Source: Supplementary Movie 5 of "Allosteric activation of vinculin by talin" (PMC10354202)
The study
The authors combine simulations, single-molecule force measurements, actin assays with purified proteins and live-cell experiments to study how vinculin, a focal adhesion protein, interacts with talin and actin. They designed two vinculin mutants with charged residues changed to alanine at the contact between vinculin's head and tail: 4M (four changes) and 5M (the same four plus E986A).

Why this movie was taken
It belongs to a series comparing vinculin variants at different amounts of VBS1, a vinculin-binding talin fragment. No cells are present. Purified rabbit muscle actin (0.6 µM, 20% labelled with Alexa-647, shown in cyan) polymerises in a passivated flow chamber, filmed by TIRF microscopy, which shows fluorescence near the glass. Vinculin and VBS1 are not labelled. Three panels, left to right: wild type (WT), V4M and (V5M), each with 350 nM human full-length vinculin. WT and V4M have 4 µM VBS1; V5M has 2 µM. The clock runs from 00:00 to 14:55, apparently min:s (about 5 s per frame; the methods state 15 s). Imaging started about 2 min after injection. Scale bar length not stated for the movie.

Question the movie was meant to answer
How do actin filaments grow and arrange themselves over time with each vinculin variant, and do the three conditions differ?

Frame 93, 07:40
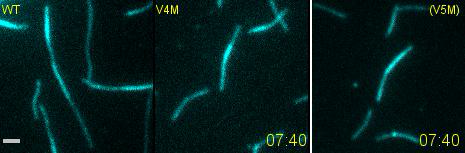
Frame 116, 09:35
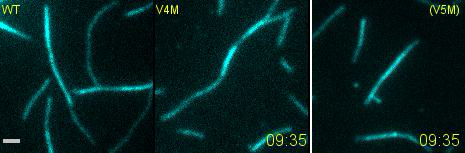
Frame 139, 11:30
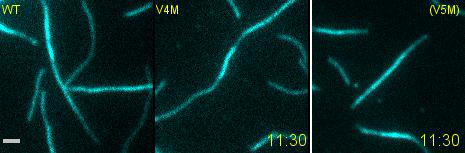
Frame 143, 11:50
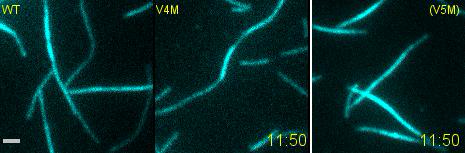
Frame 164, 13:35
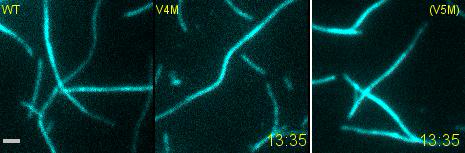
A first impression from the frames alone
The V5M rod's bright core fades while the rod lengthens. The core is near saturation at 06:45-07:40, yet the same rod is longer and more uniform by 10:10-11:30, and its upper arm is clearly dimmer by 13:35-14:55, while other bundles in the same panel stay bright. Growth alone should lengthen the rod without dimming an existing overlap. Filaments may slide along one another while staying crosslinked, trading overlap for length; short-lived tail links would permit this. Loss of a filament, tilt away from the evanescent field and bleaching are simpler alternatives.

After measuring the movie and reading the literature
Actin bundle grows while its old part fades
In the one bundle examined, actin filaments lengthen from both ends and its brightest part widens, while already formed stretches slowly lose about a quarter of their brightness; there is no sign that filaments slide apart or leave, but the cause of the fading was not tested.

First, what could not be settled: there is one rod (n = 1), no independent replicate, no raw data, and no test that separates bleaching from a change in height above the glass.

The question was whether this V5M bundle trades brightness for length, as filaments sliding apart would. Its core rises in steps of about one filament to roughly four, then falls 25% between frames 68 and 180. So the fading is real. The rest needs changing. The bright zone does not retreat: its upper edge drifts by about half a pixel per 100 frames or less, and its lower boundary moves outward by about 17 px in frames 66-106. The upper arm was empty, gained one filament and then a second, and only later dimmed by about a fifth. The rod looks more even because its lower arm filled.

Sliding predicts conserved total fluorescence. Instead the total doubled as arc length doubled, which is polymerisation. A departing filament predicts a drop of about 250 units; none of the six usable zones shows one, whereas upward steps of that size are found. Both ends advance around a still edge, so I infer filaments of mixed polarity.

What dims the older polymer is open. Single-filament stretches, with no overlap to lose, also declined in two of two windows, although only one interval excludes zero. In frames 127-180 core and arm faded at 2.5% and 3.6% per clock-minute, with overlapping intervals. That favours a cause unrelated to overlap, such as bleaching.

Several measurements go against simple, even bleaching. The bending three-layer stretch below the core faded at 8-10% per minute in frames 62-96, faster than the core. The arm was flat in frames 95-121. Zero of three usable stretches outside the rod faded smoothly, and the V4M core mainly dropped in one step. The mid-stretch dimming, with brightening just above it, could suggest a slip, but it has no ordered front and the gain exceeds the loss. Tilt or height of the moving arm is a reasonable, unproven reason.

Movie 4's V5M panel is the same recording. The paper's Fig. 5 and Supplementary Fig. 10 plot bundle fractions, not single bundles. Barbed-end growth inside uniform- and mixed-polarity vinculin bundles is already shown (PMC7682986), and anillin slides actin towards more overlap, not less (PMC8319318). The growth is ordinary and the fading probably is too; the sliding reading is not supported.

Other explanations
1. Sliding that trades overlap for length (about 4%). Predicts conserved total signal and a moving, shrinking overlap. Against: total doubles, upper edge still, bright zone widens. For: mid stretch dims while u -2 to 9 brightens in frames 62-96. But the dimming has no ordered front (half-decline at frames 80, 79, 69, 72 going up the rod) and the brightening (8,937 to 11,581) exceeds the mid loss (8,811 to 7,457). Core texture lag was ambiguous, so a slip of 1-2 px is not excluded.
2. Loss of a filament (about 3%). Needs a drop of about 250; none in 6 of 6 zones, while upward steps of 200-306 are detected by the same test. The mid stretch loses 90-140 gradually, so a partial or slow loss there is not fully excluded.
3. Height, tilt or focus as the main cause of fading (about 30% within the best explanation). For: faster fading in the bending stretch, a 6-10% dip in core and arm near frame 125, flat arm in frames 95-121.
4. Bias from rod slope: real, and corrected. Uncorrected lower-arm drops of 99-106 near frames 103-114 fall to 54 or less.
5. Display scaling or background (about 5%). Local background subtracted; background near the core rises from about 21 to 25; no step against Movie 4's encoding.

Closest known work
Nearest: PMC7682986 (passages opened). Same: vinculin activated by VBS1 bundles growing actin in TIRF; kymographs show barbed-end growth in pairs of uniform and mixed polarity, zippering without change in filament dynamics, and filament number from single-filament fluorescence. Differs: no V5M; fading is not discussed in the passages read. Left as new: only that one V5M bundle behaves the same way.
PMC8319318 (passages opened): anillin slides actin in bundles, always towards more overlap; they state they did not see sliding that decreased overlap. The proposed sliding would be the opposite.
PMC10354202 (source, passages opened). PMC9479110 (title and opening only): filament elongation and fascin bundles.

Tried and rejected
Core texture cross-correlation for sliding: ambiguous, lags -6 to +6 px as layers were added; arm lag 0 px, frames 105-180, r 0.96. Controls rejected: WT short upper-right filament (uneven background, signal rises), Movie 3 V5M filament (rises +4.9%/min, crossing near frame 170), V4M core (step near frame 121). Stuck dots: peaks do not fall early, and bundles later cross them. Early one- to three-layer rates were all negative, but 3 of 4 intervals include zero. My first claim of even fading along the whole rod was rejected by checks. Not possible here: raw intensities, two-colour filaments, a bleaching series.

